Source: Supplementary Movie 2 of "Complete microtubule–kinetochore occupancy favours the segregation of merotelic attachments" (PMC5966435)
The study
The authors treat dividing human hTert-RPE1 cells (non-cancerous retinal pigment epithelial cells) with a low, sub-cytotoxic dose of BAL27862, a drug that targets microtubules and blocks their growth, and test how kinetochores and chromosomes behave during mitosis.

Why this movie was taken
It is the drug-treated example (12 nM BAL27862), paired with a DMSO control in Movie 1, used for automated tracking of sister kinetochores. The cell is described as being in metaphase. It expresses GFP-CENPA, which marks centromeres/inner kinetochores, shown as white spots on black; microtubules and DNA are not labelled. Single panel. The tracking method uses wide-field 3D stacks with 0.5 µm steps, deconvolved; how the stack is displayed here is not stated. Images every 15 s; the printed clock runs from -03:00 to 12:00 (apparently min:s; what time zero marks is not stated). Scale bar 5 µm.

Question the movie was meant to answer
How do the kinetochores move over time in a cell treated with low-dose BAL27862, and how are they spaced and arranged?

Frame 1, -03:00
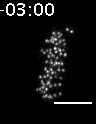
Each chromosome in this RPE1 cell carries two sister kinetochores, built on CENP-A chromatin and facing opposite spindle poles. In other work each human kinetochore binds a bundle of roughly 9 (HeLa) to 13 (RPE1) microtubules (PMC9365394). Growth and shrinkage of these bundles, together with the spring-like centromeric chromatin between sisters, make bi-oriented pairs oscillate across the spindle equator, while tension stretches them apart. Low-dose BAL27862 should impair microtubule growth without dismantling the spindle, so the test is whether kinetochores still align, stretch and oscillate, and whether the cell can satisfy its checkpoint and enter anaphase.

The cell has largely congressed its chromosomes: many dozens of GFP-CENPA spots form an elongated plate about 9 µm long and 3 µm wide, whose perpendicular is probably the unlabelled spindle axis. So narrow a plate means the disc of chromosomes is seen nearly edge-on, with the spindle lying close to the image plane. Its raggedness need not be a drug effect, since the DMSO-treated cell's plate is at least as broad in projection. One likely sister pair sits just outside one end of the plate, about 0.7 µm apart. That is below the roughly 0.8-0.93 µm rest lengths given for RPE1 centromeres (PMC12935310, PMC7196887), hinting at low tension, although tilt of this one pair in depth would shorten it. Sisters elsewhere are too crowded to pair by eye. No segregation has begun, and a single frame cannot reveal attachment or motion.

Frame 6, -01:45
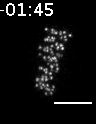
The kinetochores remain mobile under the drug, so the spindle still exerts force on the chromosomes and the cell stays in metaphase. GFP-CENPA spots at the plate's margin shift by a few tenths of a micron between frames, and some at one edge moved inward roughly 0.7 µm in 30 s, within the speeds modelled for RPE1 kinetochores (PMC12935310). Microtubule growth is therefore probably slowed rather than stopped, although whole-plate movement contributes, and crowding at 15 s intervals prevents me from following full oscillations.

Tension across most centromeres looks low. During this interval kinetochores show a preferred spacing of about 0.65 µm along the presumed spindle axis and none along the plate, the signature of sister pairs. The DMSO cell's kinetochores, measured the same way, prefer about 1.04 µm, matching the 1.04 µm median reported for untreated RPE1 cells (PMC12935310). Because the plate is nearly edge-on, spindle tilt cannot explain most of this difference. The outlying pair, about 0.8 µm apart at -02:45, is more stretched than most; it appears to have joined the end of the plate by about -02:15, after which its pairing is ambiguous.

The plate keeps a slant of about 10°, while its lower third narrows from about 2.8 to 2.2 µm as kinetochores on one side move inward. Local realignment, or rotation of the spindle, could explain this. No sister sets separate, so cohesion evidently persists.

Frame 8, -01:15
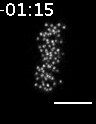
The spindle probably swings and drifts with its chromosomes while the cell remains in metaphase. Both ends of the kinetochore plate shift about 0.5 µm in the same direction, and the upper half also moves sideways, so much of the slant is lost within 30 s. Such coordinated motion favours spindle rotation over the local realignment I suggested earlier, and means the speed I gave then may include whole-plate movement. Pulling by astral microtubules at the cortex could cause it, though neither is labelled and whole-cell movement is possible.

Some movement is local. Near the lower end, a kinetochore appears to move roughly 1 µm outward while most neighbours do not follow. A possible sister trails it by about 0.8-0.9 µm, as expected if one microtubule bundle shortens while its partner lengthens. Another likely pair, at the upper edge, keeps a projected spacing of about 0.65-0.75 µm as it travels with the plate, so it shows no clear stretching. Sister sets still have not separated.

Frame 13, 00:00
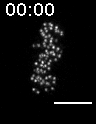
The cell remains in metaphase, and its kinetochores now show signs of the back-and-forth motion expected when microtubule bundles can still both grow and shrink. The kinetochore that jutted from the lower plate at -01:15 appears to move back to its edge by -00:45, consistent with a reversal, though crowding leaves its identity uncertain.

Tension seems to differ between centromeres. At the lower end, one likely sister pair stays about 0.6-0.7 µm apart from -00:45, while its neighbour widens from roughly 0.65 to 0.85 µm, possibly as centromeric chromatin stretches, although a change in tilt could do the same.

From -00:30 the plate slants again and bends, so rigid spindle rotation alone does not explain its shape. Beside the upper-middle plate, a probable pair about 0.6 µm apart becomes isolated, largely because neighbours move inward; its outer kinetochore moves out only about 0.35 µm. It may be weakly or unevenly pulled, but its attachment is not visible. No sister sets separate, so clock zero does not coincide with visible anaphase.

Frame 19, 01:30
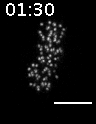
The metaphase spindle still returns straying chromosomes to the plate, so displacement from it need not mean failed attachment. The probable sister pair isolated beside the upper-middle plate at 00:00 moves inward about 0.8 µm by 00:30, keeping a spacing near 0.6-0.7 µm. That corrects my suggestion of weak pulling: it was more likely on a temporary excursion.

Between 00:45 and 01:15, a kinetochore on each side of the upper half juts out, and both lie near the plate's edge by 01:30. The one on the first side could be the same pair swinging out again, which would fit an oscillation of roughly a minute; untreated RPE1 kinetochores oscillate with a period near 84 s (PMC12935310). Crowding prevents certainty. By contrast, one kinetochore at the lower edge stays peripheral throughout, its sister unclear.

The bend straightens by about 00:45, then the lower half bulges again. The kinetochores' spread across the plate, almost constant until 01:15, is slightly larger at 01:30, with small visible gaps, though the plate is still about 9 µm long. Uncoordinated chromosome movement, spindle tilt in depth or the very first parting of sisters could explain this; no two sets can yet be told apart.

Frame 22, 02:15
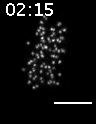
Anaphase is probably beginning: the kinetochores are spreading apart along the spindle axis, as expected when cohesin gives way and sisters part. Their spread about the plate's midline grows in every frame from 01:30, from about 1.0 to 1.3 µm (standard deviation), after staying near 0.9 µm through metaphase. They now span nearly 5 µm across the middle, while plate length stays near 9 µm. Tilt of the disc-shaped plate would also broaden it in projection, but would not readily open the partial gap now running along its interior. The groups on either side of that gap have centres about 2 µm apart, which puts the first separation near 01:30-02:00.

Beside the upper-middle plate, one kinetochore moves outward about 0.6 µm between 01:45 and 02:00, then only about 0.2 µm more. The spacing to its nearest inner neighbour grows from roughly 0.6 to 0.9 to 1.3 µm. This could be a sister pair coming apart, or one chromatid leading its neighbour toward the same pole. A second, lower outlier stays displaced from 02:00.

The gap is still interrupted and no two clean parallel sets have formed. The many close pairs of spots may be sisters not yet resolved or neighbouring chromosomes within one set, so the pixels alone cannot say which chromosomes have parted.

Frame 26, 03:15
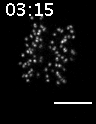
The cell is now plainly in anaphase: two GFP-CENPA sets move apart across a lengthwise gap, separating sister chromatids toward opposite poles. The partial gap of 02:15 widens by 02:45 and runs almost the full plate length by 03:15. The centres of the sets go from about 2.2 to 3.7 µm apart, or about 0.7 µm/min per set.

From other work, satisfying the checkpoint lets APC/C trigger securin destruction, freeing separase to cut cohesin. This dose thus still permits enough attachment for that step. Kinetochore-fibre shortening is depolymerisation, which a growth inhibitor need not block, but without visible poles I cannot separate it from spindle elongation.

Each set is ragged, about 2-3 µm deep, and several kinetochores trail near the lower gap. They may be slow or merely tilted; lasting lagging is not yet shown.

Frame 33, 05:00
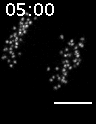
The spindle is driving the sister chromatids apart steadily. The centres of the two GFP-CENPA sets go from about 3.7 to 7.5 µm apart in 105 s, or about 1.1 µm/min per set, somewhat faster than at onset and with no obvious pause. In other human cells, kinetochores track shortening microtubule ends while midzone sliding lengthens the spindle; without poles or microtubules I cannot apportion the two here.

Both sets tilt together, mostly between 03:30 and 03:45, so the spindle probably rotates, perhaps through astral pulling at the cortex.

One set tightens into a band as a kinetochore jutting from its inner side at 04:30 largely rejoins by 05:00. In the other, a kinetochore almost stationary from 03:45 to 04:00 probably then catches up. That set stays looser: several kinetochores at its lower end still trail, the innermost by about 2 µm. Uneven pulling or imperfect attachment could explain this, as could tilt, but the midzone itself is clear, so none is stranded there.

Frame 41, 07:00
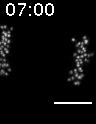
The spindle keeps separating the chromatids, probably more slowly. The GFP-CENPA sets go from about 7.5 to 10 µm apart in two minutes, or 0.6-0.7 µm/min per set, against 1.1 before. One set now leaves the field at its outer side, so this is an underestimate. If the slowing is real, kinetochore fibres may be nearing their shortest length, leaving spindle elongation to do more of the work, but the poles are unlabelled.

Both sets and the axis between them turn back together, largely undoing the earlier tilt. That favours rotation of the whole spindle, with cortical pulling a possible cause.

The looser set tightens. Its innermost lower kinetochores, about 2 µm behind the band at 05:00, are only about 1 µm behind by 07:00, so they were late rather than persistently lagging. This makes lasting misattachment less likely. From 05:45 a few faint kinetochores project poleward from its middle, perhaps because they are closer to the pole. The midzone holds no stranded centromeres.

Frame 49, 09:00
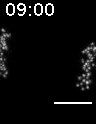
The chromatids are still moving apart, but more slowly again. The inner edges of the two GFP-CENPA sets go from roughly 7.7 to 9.2 µm apart in two minutes, or 0.3-0.4 µm/min per set. I use inner edges because the outer parts now lie out of view. This supports the slowing suggested earlier and fits late anaphase, when kinetochore fibres are probably short and spindle elongation dominates; the drug might also limit midzone microtubule growth, but without poles or microtubules I cannot test either.

The spindle is probably still rocking. Until about 08:00 the sets shift in opposite directions along their lengths and the more visible one straightens; after 08:15 that set swings back about 1 µm and tilts again. Uneven cortical pulling on astral microtubules could do this.

A kinetochore trailing at the upper end of that set joins the band by 07:45, while the lower ones stay about 1 µm behind. The sets, each still about 6 µm long, show no clear telophase compaction, and no centromere is visible between them.

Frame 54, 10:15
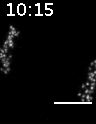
The anaphase spindle is rotating as a unit while its elongation nearly stalls. Both GFP-CENPA sets tilt the same way by roughly 10°, and they slide oppositely along their lengths: the looser set by about 1.2-1.5 µm, the other by about 0.4 µm. The axis joining them turns by a similar angle, continuing the swing begun after 08:15. Cortical dynein pulling on astral microtubules is a likely cause, but turning of the whole cell is possible. Unequal travel suggests some drift as well.

Measured between matching landmarks along the turning axis, the sets separate only about 0.3-0.6 µm in 75 s, or 0.1-0.2 µm/min per set, within reach of measurement error. Spindle elongation is probably near its end, whether from normal anaphase completion or from limited midzone microtubule growth under the drug.

The lower kinetochores of the looser set keep their offset of about 1 µm as they turn with it, so they are carried with their set. The more fully visible set remains about 6 µm long, without telophase compaction.

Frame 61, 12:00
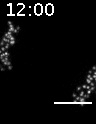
The spindle has probably reached its final pole-to-pole extent, since the two GFP-CENPA sets stop separating. Their separation changes by no more than about 0.3 µm in 105 s, with no consistent sign, which fits the end of anaphase elongation. Whether the drug limits midzone growth cannot be told from kinetochores alone.

The axis between the sets turns about 5° further, but the sets no longer turn together. The looser one tilts roughly 10° more, while the tighter one holds its tilt to within about 5°, with at most a small swing back after about 11:00. The rotation as a unit I described at 10:15 therefore does not continue. The looser set may be pivoting around its own pole as the daughter halves reshape, or the spindle may be bending; cell outlines would be needed to decide.

Two kinetochores at the upper end of the tighter set and the lower ones of the looser set still trail by about 1 µm, but move with their sets. The tighter set remains about 6 µm long, without telophase compaction. No centromere is visible between the sets, though unlabelled chromosome-arm bridges would escape notice.

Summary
Sister kinetochores on CENP-A chromatin bind microtubules from opposite poles. Microtubule growth, shrinkage and tension align them until cohesin is cleaved. In this BAL27862-treated cell, the chromosomes formed a plate about 9 µm long and 3 µm wide by -03:00. Kinetochores made short excursions, some apparently reversing, and an isolated pair returned to the plate by 00:30, so the spindle was still exerting force. The plate bent and tilted, then broadened steadily from about 01:30. A gap visible at 02:15 widened into two chromatid sets by 03:15, placing anaphase onset near 01:30-02:00, not at clock zero. The sets separated at about 0.7 µm/min each at first and 1.0-1.1 µm/min until 05:00, then slowed to 0.6-0.7 and 0.3-0.4 µm/min, and stopped measurably separating by 12:00. Kinetochore-fibre shortening followed by spindle elongation probably explains this, but poles and microtubules were unlabelled. Several kinetochores trailed their sets, but no centromere was seen stranded between them. The spindle axis turned repeatedly, and telophase compaction was not seen.

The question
The movie answers it mainly for spacing. Under the drug, kinetochores aligned in an irregular plate, remained mobile and then segregated in two sets (-03:00, 00:00, 03:15, 07:00). Taken together, metaphase kinetochores had a preferred spacing of about 0.68 µm along the spindle axis and none along the plate, as sister pairs would. The DMSO cell gave about 1.04 µm by the same measure, matching the median in untreated RPE1 cells (PMC12935310). The drug-treated sisters were thus close together, below the 0.8-0.93 µm rest lengths given for RPE1 (PMC12935310, PMC7196887). Tilt cannot explain most of this because the plate was nearly edge-on. The plate was no looser than the control's. Local excursions reached about 0.5-1 µm (-01:15 to -00:45, 00:00 to 00:30), but crowding at 15 s intervals hid regular oscillations, so damping cannot be judged. This is one cell per condition; 3D tracking of many cells is needed.

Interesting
First, the cell entered anaphase although its sisters were barely stretched. Weakly stretched or partly occupied kinetochores may satisfy the checkpoint; in other work, checkpoint silencing needs only about half-maximal microtubule occupancy, and not full tension (PMC7196887). I am confident of anaphase and of the short spacing in this cell; low occupancy is a guess. Combine 3D sister tracking with Mad1 or Mad2 imaging, then count microtubules per kinetochore by electron tomography.

Second, between 03:00 and 05:00 the chromatid sets parted at about half the speed of the DMSO cell's, 1.0 against 1.9 µm/min per set. Weaker pulling, slower elongation or ordinary variation between cells could explain it; confidence in a drug effect is low. Label the poles, separate kinetochore-fibre shortening from elongation, and compare many cells.

Third, kinetochores trailing by about 2 µm at 05:00 largely caught up by 07:00, yet some stayed about 1 µm behind to 12:00. Merotelic attachments may have been pulled into place: most lazy kinetochores in untreated RPE1 cells are corrected early in anaphase, and low sister spacing forecasts laziness (PMC8629432). Tilt or plate position could also explain it; confidence is low to moderate. Label microtubules and compare lagging with and without the drug.

